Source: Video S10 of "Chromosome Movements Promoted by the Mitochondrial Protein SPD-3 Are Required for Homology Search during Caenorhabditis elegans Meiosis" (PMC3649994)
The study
The authors film the germ line of live, levamisole-treated C. elegans hermaphrodites to study how chromosome ends move on the nuclear envelope at the start of meiosis, when homologous chromosomes look for each other. They compare different genotypes and treatments.

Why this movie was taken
It is one of the sodium azide treatments, to be compared with untreated worms. Azide reversibly inhibits cytochrome C oxidase in mitochondria and depletes ATP. Young adult worms were kept in 0.1 mM azide for 5 hours, then imaged immediately. They express SUN-1::GFP (shown in grey), a protein of the inner nuclear envelope; its brighter aggregates are where chromosome ends attach. The field is one panel of germ line filmed for transition zone nuclei (early meiotic prophase). Sections 1 µm apart through the whole depth of the nuclei were taken every 5 s, and the methods describe maximum projections for such movies. The printed clock runs from 0 to 5 min 50 s. Scale bar 15 µm.

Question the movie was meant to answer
How do SUN-1::GFP aggregates behave over time in worms exposed to a low azide dose for several hours?

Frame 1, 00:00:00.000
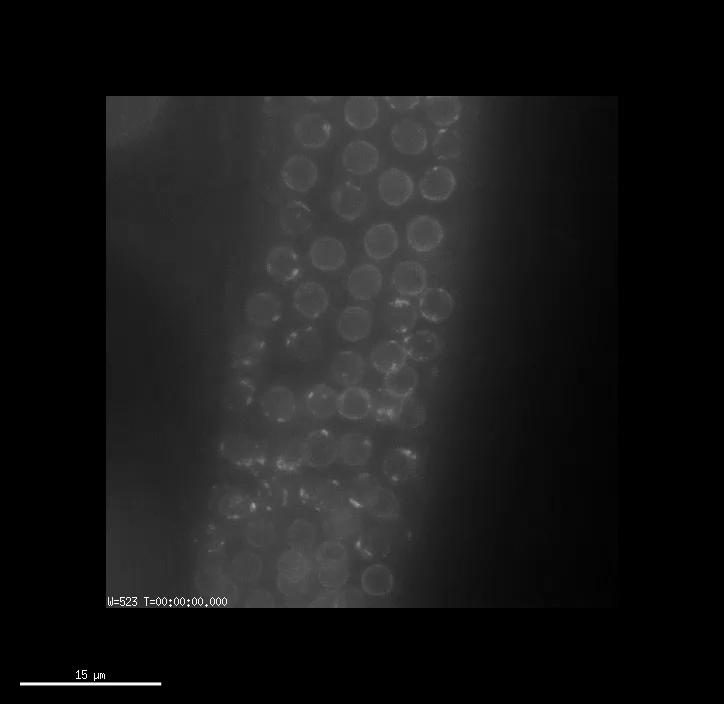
This stretch of gonad holds germ nuclei entering and passing through early meiosis, each outlined by SUN-1::GFP in its inner nuclear membrane. From other work, SUN-1 binds the KASH protein ZYG-12 in the outer membrane, and ZYG-12 engages dynein on cytoplasmic microtubules. Chromosome ends carrying pairing centers attach to this bridge from inside, and meiotic kinase signalling (CHK-2, PLK-2) gathers SUN-1 into patches there. The patches normally race along the envelope, meeting, fusing and splitting, which helps homologs find and test one another.

Dynein burns ATP, and the kinases that maintain patches need it too. Five hours of low-dose azide therefore asks whether patches persist, and whether they still move, when mitochondrial ATP supply is curtailed.

For now, attachment sites are still assembled: a band of nuclei carries bright patches, many gathered on one side of the envelope, the arrangement typical of the transition zone. Nuclei at one end of the band have smooth, even rims and are probably premeiotic; those at the other have mostly even rims with a few remaining patches, probably pachytene. The rims are round and intact, so the treatment has not grossly disrupted the envelopes. A single time point cannot show whether the patches are moving.

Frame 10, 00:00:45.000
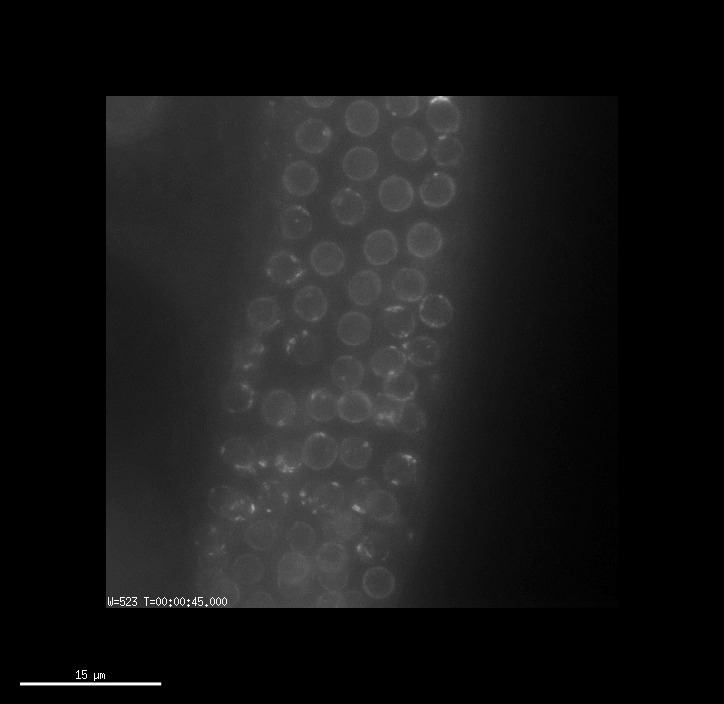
The chromosome attachment sites are holding almost still. Over 45 s most SUN-1::GFP patches keep their place on their own envelope: nuclei in the transition band retain the same one-sided clusters, and a nucleus with a bar-like patch still carries it on the same side, its centre shifted by only about 0.6 µm. In untreated germ lines, other work reports most patches moving at 40–160 nm/s and often meeting and parting within a minute (PMC2991264). In this study's untreated control the patch pattern decays within 15 s, whereas here it is still closely matched after 45 s.

Force has not vanished, however. From about 0:40, in one nucleus near the gonad edge, a patch stretches and the envelope beneath it is drawn outward by about 0.4 µm while the opposite rim stays put. Dynein probably still pulls there; patches in untreated germ lines also make the envelope bulge (PMC2991264).

So patch maintenance and patch transport look separable here: aggregates persist while motion is strongly reduced. Probably low ATP limits dynein before it undoes the phosphorylation that keeps SUN-1 clustered, though altered microtubules could also slow the patches.

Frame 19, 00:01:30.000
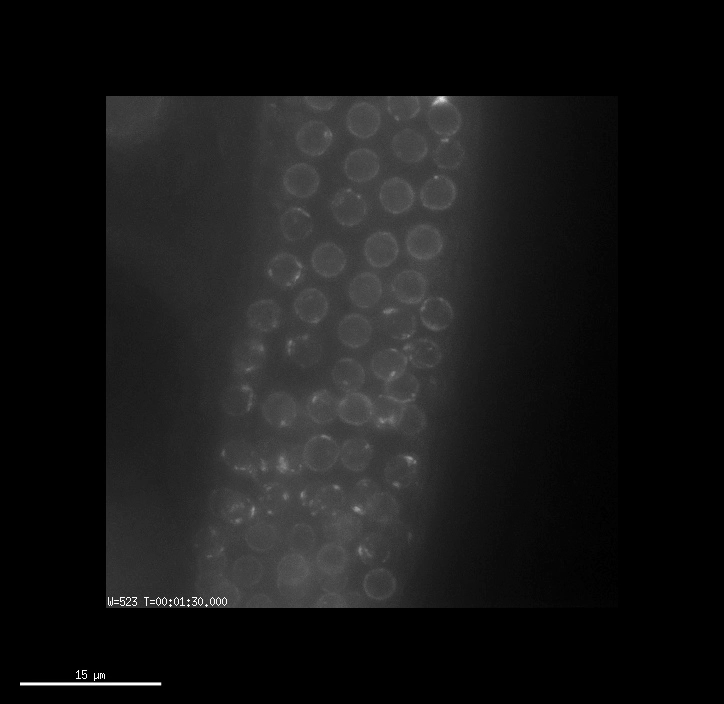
The attachment sites are still held in place, but a residue of pulling is visible on the envelope itself. In the nucleus near the gonad edge whose envelope had begun to bulge, the stretched SUN-1::GFP patch draws the rim to a point about 0.5 µm beyond its earlier outline at 0:50, and by 1:00 the envelope has largely sprung back to round. A brief pull followed by elastic recoil fits this better than drift, because the opposite rim does not move.

Elsewhere patches creep or change shape within a small territory. In one transition-zone nucleus, separate patches on one side of the envelope draw into a short bar, while another patch nearby stays distinct. In a neighbouring row, a broad crescent becomes a more compact cluster over tens of seconds. These shifts are about 1 µm or less, and most other clusters keep their side of the nucleus.

Azide at this dose therefore appears to leave a slow remnant of movement. Probably a few dynein motors still pull intermittently on the remaining ATP, enough to dent an envelope or nudge neighbouring patches together but not to drive long runs; passive diffusion or slight changes in depth could explain some of the patch regrouping. Overall clustering persists, with no sign that SUN-1 is dispersing.

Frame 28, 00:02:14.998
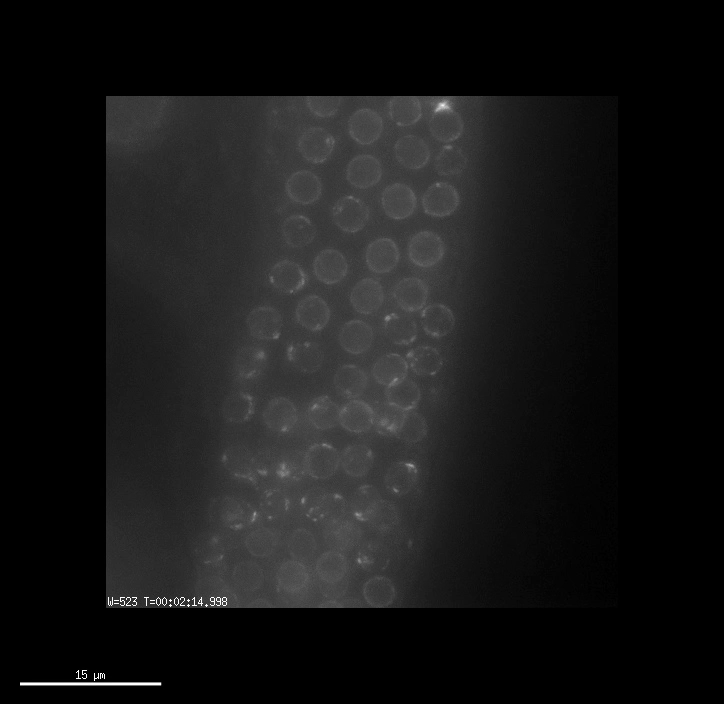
The chromosome attachment sites keep rearranging locally without travelling around the nucleus. In one transition-zone nucleus near the gonad edge, an elongated SUN-1::GFP bar holds its shape for about 20 s, then shortens into a compact patch on the same side of the envelope. In another, several neighbouring patches draw into a curved bar along the rim and stay that way. The shifts are again about 1 µm or less, after allowing for the whole tissue drifting by a similar distance, and most clusters keep their side.

Bar-to-spot changes like this suggest that the SUN-1 assemblies remain deformable, so the sites are probably short of sustained pulling force rather than locked in place. Weak, intermittent dynein activity or relaxation of a stretched patch could both produce them; a patch tilting in depth could mimic some. Smooth-rimmed nuclei stay even, and the patches show no general loss, so clustering still outlasts transport.

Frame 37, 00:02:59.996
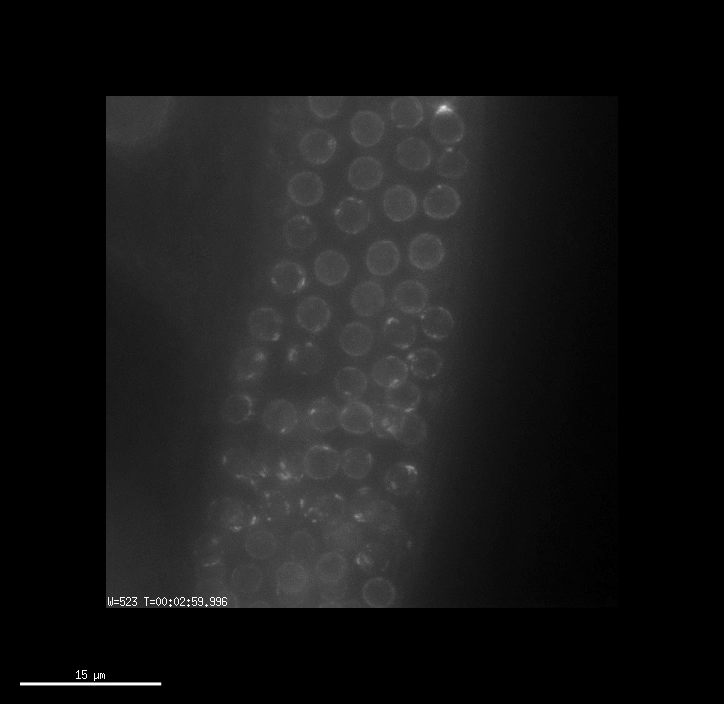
One attachment site now begins a slow journey, the first sustained one I can follow. In a transition-zone nucleus near one gonad edge, a small SUN-1::GFP patch had stayed on the rim opposite a large cluster for over two minutes. From about 2:20 it leaves the rim and creeps over the face of the nucleus toward that cluster, covering about 0.7 µm by 3:00, mostly in one 20 s stretch at roughly 30 nm/s. It elongates as it goes. The large cluster keeps its place, shape and orientation, so rolling of the whole nucleus is an unlikely cause. Even this pace lies within the 0–40 nm/s background range that other work measured in azide-killed worms (PMC2991264), but its steady direction suggests weak pulling rather than jitter.

Elsewhere the patches stay local. Near the other edge two short patches draw into line along the rim, and in a mid-zone nucleus patches on one side come to look like a single short bar within about 15 s, which then persists.

Clusters persist and smooth rims remain smooth. Most chromosome ends are therefore probably sampling few new neighbours, even though their attachment patches survive.

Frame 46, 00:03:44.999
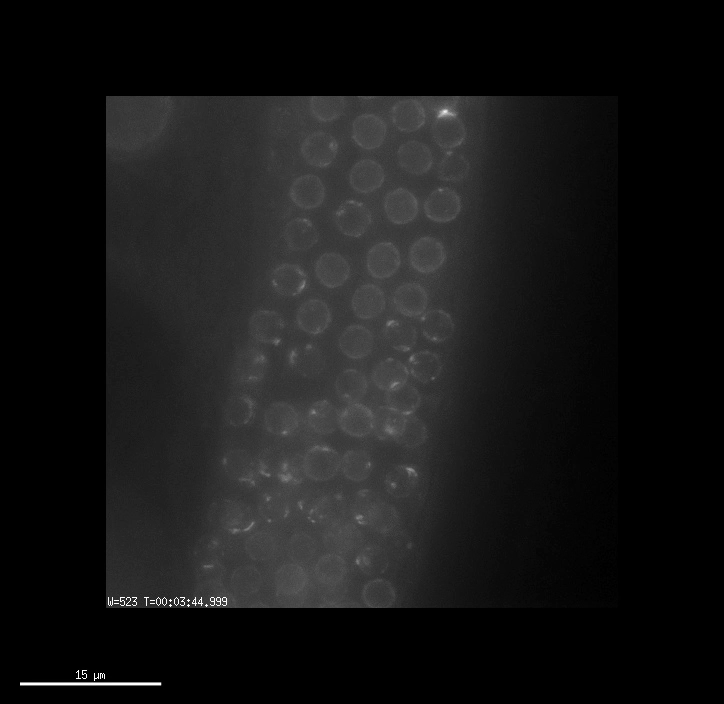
Attachment sites still creep, and neighbours can touch, while fast transport stays suppressed. In the nucleus where a small SUN-1::GFP patch left the rim, that patch gathers into a compact spot and continues toward the opposite cluster, by 3:40 about 1.1 µm from where it set out; the cluster itself has not moved.

Near the other gonad edge, two patches on the same side of an envelope stay separate for about 25 s. At 3:30 one of them stretches along the rim toward its neighbour, and within 5–10 s a dim bridge spans the gap, making an arc about 2 µm long. The bridge never becomes as bright as the patches and is already weaker by 3:45, so the two probably abut or share a thin strand of SUN-1 rather than fuse. Brief local pulling or stretching of a SUN-1 assembly could produce this.

Just beyond that nucleus, two short patches that had lined up merge into one bar by about 3:10. Smooth rims stay smooth. Chromosome ends that already lie close may therefore still meet, but only slowly are more distant ones brought nearer. SUN-1 alone cannot tell whether the joined sites belong to homologs.

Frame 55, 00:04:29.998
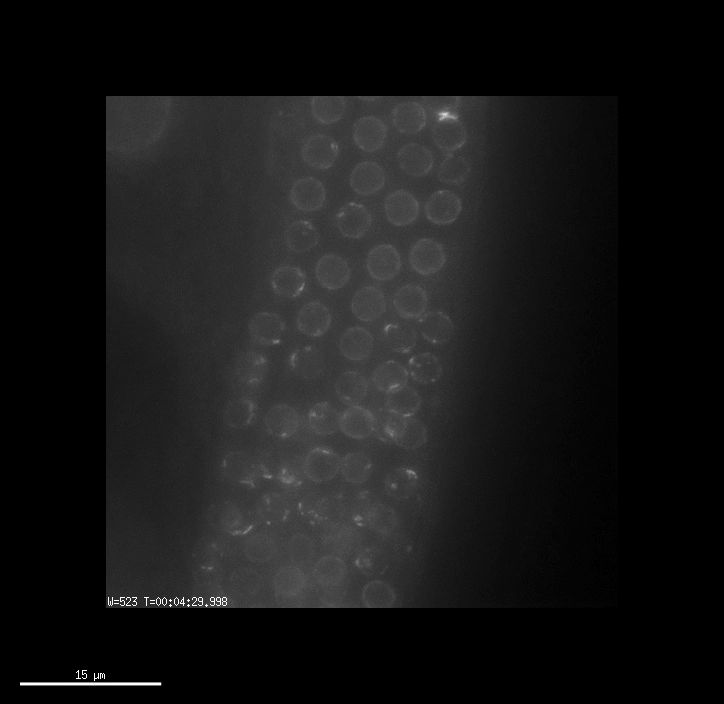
Neighbouring attachment sites also come apart, so their contacts are reversible. In the transition-zone nucleus near the gonad edge, the dim bridge of SUN-1::GFP weakens and for most of this interval two short bars lie end to end with a gap between them, clearest from about 3:50 to 4:15. By 4:25–4:30 the gap is filling again. This argues that the patches abut or link loosely rather than fuse stably. In a nucleus just beyond it, a single bar ends as two spots. Near the opposite edge, a small spot separates from a cluster at about 4:20 and stays distinct. In a mid-zone nucleus, by contrast, scattered patches line up into a beaded arc along the rim.

The patch that had been creeping across one nucleus nearly pauses, adding only about 0.1 µm, so its movement is intermittent. Most other clusters keep their places. Weak residual dynein pulling in differing directions, or passive relaxation, could account for joining and parting; tilting of a patch in depth could mimic some of it. Chromosome ends probably still jostle with near neighbours, and none is carried quickly to a distant part of the envelope.

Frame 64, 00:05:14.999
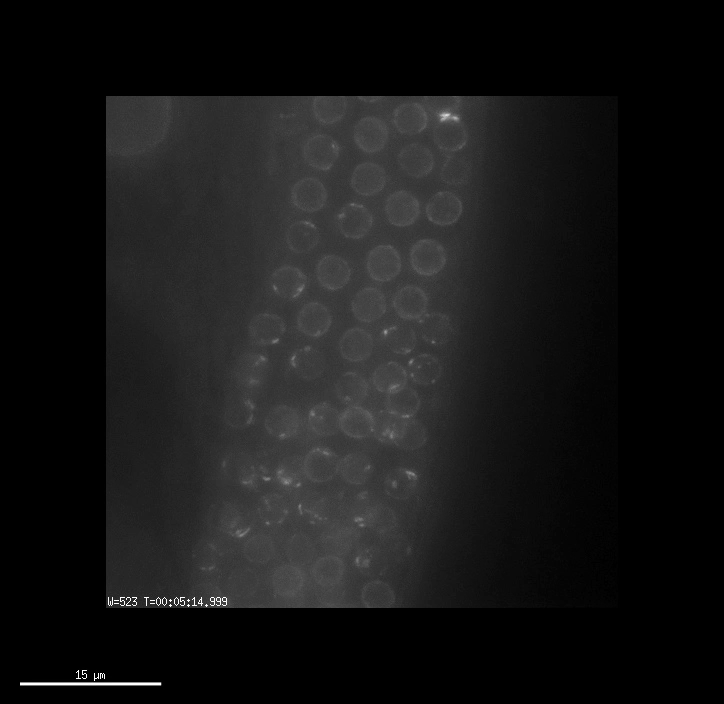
Attachment sites keep joining and shortening, and some do so by slow one-way sliding. In the transition-zone nucleus near the gonad edge, one of the two SUN-1::GFP bars slides along the rim by about 0.8 µm between 4:30 and 5:10, roughly 20 nm/s, until it lies against its neighbour; the two then read as a compact bar. The same sites have touched, parted and come together again over about 100 s, which supports loose, reversible contact. Toward the pachytene end, a crescent-shaped patch contracts to a compact spot on the same side of its envelope. Weak residual dynein pulling or relaxation of stretched assemblies could explain both, though a small depth change could shorten a patch in projection.

The patch creeping over the face of one nucleus moves on again, by about 0.2 µm. The beaded arc in the mid-zone nucleus persists, and the bar just beyond the edge nucleus stays split in two. Smooth rims remain even. I see no fast run and no general loss of clustering, so this ATP shortage still affects movement more visibly than attachment-site maintenance.

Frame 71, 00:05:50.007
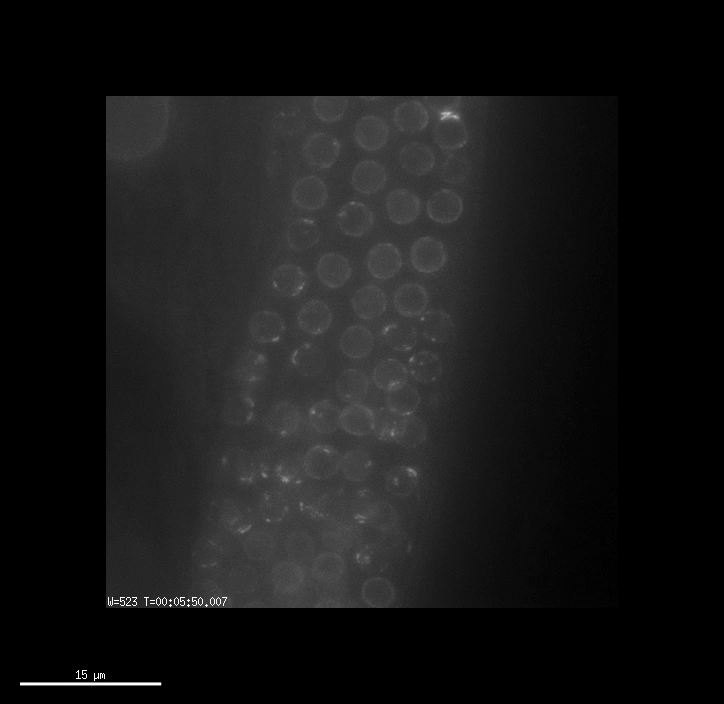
The attachment sites end the movie assembled, with fast transport suppressed but slow creep still going. Over these last 35 s most SUN-1::GFP patches keep their shape and side of the envelope, including the bar in the nucleus near the gonad edge and the beaded arc in the mid-zone. In one crowded transition-zone nucleus, a cluster resolves into a compact bright bar and a broader, dimmer patch beside it, although a slight depth change could also separate them in the image. The patch that left the rim of one nucleus at about 2:20 has now crept about 1.5 µm in projection and lies near the middle of the nuclear face; its distance from the opposite cluster has fallen from about 3 to 2 µm.

Across nearly six minutes, most chromosome ends probably jostled only with near neighbours, while a few drifted slowly toward other sites. Persistent patches with little, slow travel fit dynein-driven movement being more sensitive to this ATP shortage than patch maintenance, but SUN-1::GFP measures neither ATP nor motor activity, so altered microtubules remain possible. Without a washout, the movie cannot show whether movement would recover.

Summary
SUN-1 in the inner nuclear membrane links attached chromosome ends, through ZYG-12, to dynein and microtubules outside. From other work, phosphorylation keeps SUN-1 in patches while dynein sweeps them along the envelope, mostly at 40–160 nm/s (PMC2991264). After 5 hours in azide, patches are still assembled at 0:00, many on one side of transition-zone nuclei. They stay assembled to 5:50, through about 2 µm of shared tissue drift, and most keep their side of the nucleus.

Movement remains, but is slow. Patches shorten, spread or regroup by about 1 µm or less per interval. At 0:40–0:55 one patch draws its envelope outward by about 0.5 µm before it recoils, so some pulling force survives. From 2:20 a patch in another nucleus creeps about 1.5 µm over the nuclear face toward an opposite cluster, at 30 nm/s or less. Near one gonad edge, two patches are joined by a dim bridge at 3:30, lie apart around 4:00, and slide together again by about 5:10. I saw no fast run. Smooth-rimmed nuclei stay smooth. Probably the remaining ATP supports patch upkeep better than sustained dynein transport.

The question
SUN-1::GFP aggregates persist but are strongly slowed, changing shape, creeping, and occasionally joining or parting with close neighbours. The movie answers this clearly as a description. After 45 s the local patch pattern still correlates at about 0.90 with itself, against 0.44 in the study's untreated control and 0.93 in worms given 5 mM azide for 10 minutes. Patches cover about half the area they do in the control, but several times more than at 5 mM. These are single movies of different worms, so the brightness comparison is weak.

It answers the cause only partly. It contains no pre-treatment view or washout, and reports neither ATP, dynein nor microtubules. Dynein knockdown (dhc-1 RNAi) in the same study also slows patches (0.68 at 45 s), which is consistent with motor failure but does not prove it. Depth changes could mimic some joining or splitting, and only a few patches were tracked.

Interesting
1. Strongly patched nuclei sit beside smooth-rimmed ones, and a very bright cluster, which drift brings into view by about 0:30, lies among the mostly smooth nuclei at the probable pachytene end. These may be nuclei delayed by unfinished pairing or synapsis. The mixture is clear, its cause uncertain. Stain for phosphorylated SUN-1, SYP-1 and pairing centers, with and without azide.

2. One patch dents its envelope outward and another creeps in one direction for minutes, so low ATP may leave dynein able to hold or pull briefly but not to run. I have good confidence in the displacements and low confidence in the motor. Film patches with labelled dynein and microtubules, with and without dynein depletion.

3. Patches link, part and realign over about 100 s, suggesting loose contact rather than stable fusion. I have moderate confidence in the shape changes and low confidence in the mechanism. Label two pairing centers and film faster with finer depth sampling, to separate residual pulling from passive relaxation.

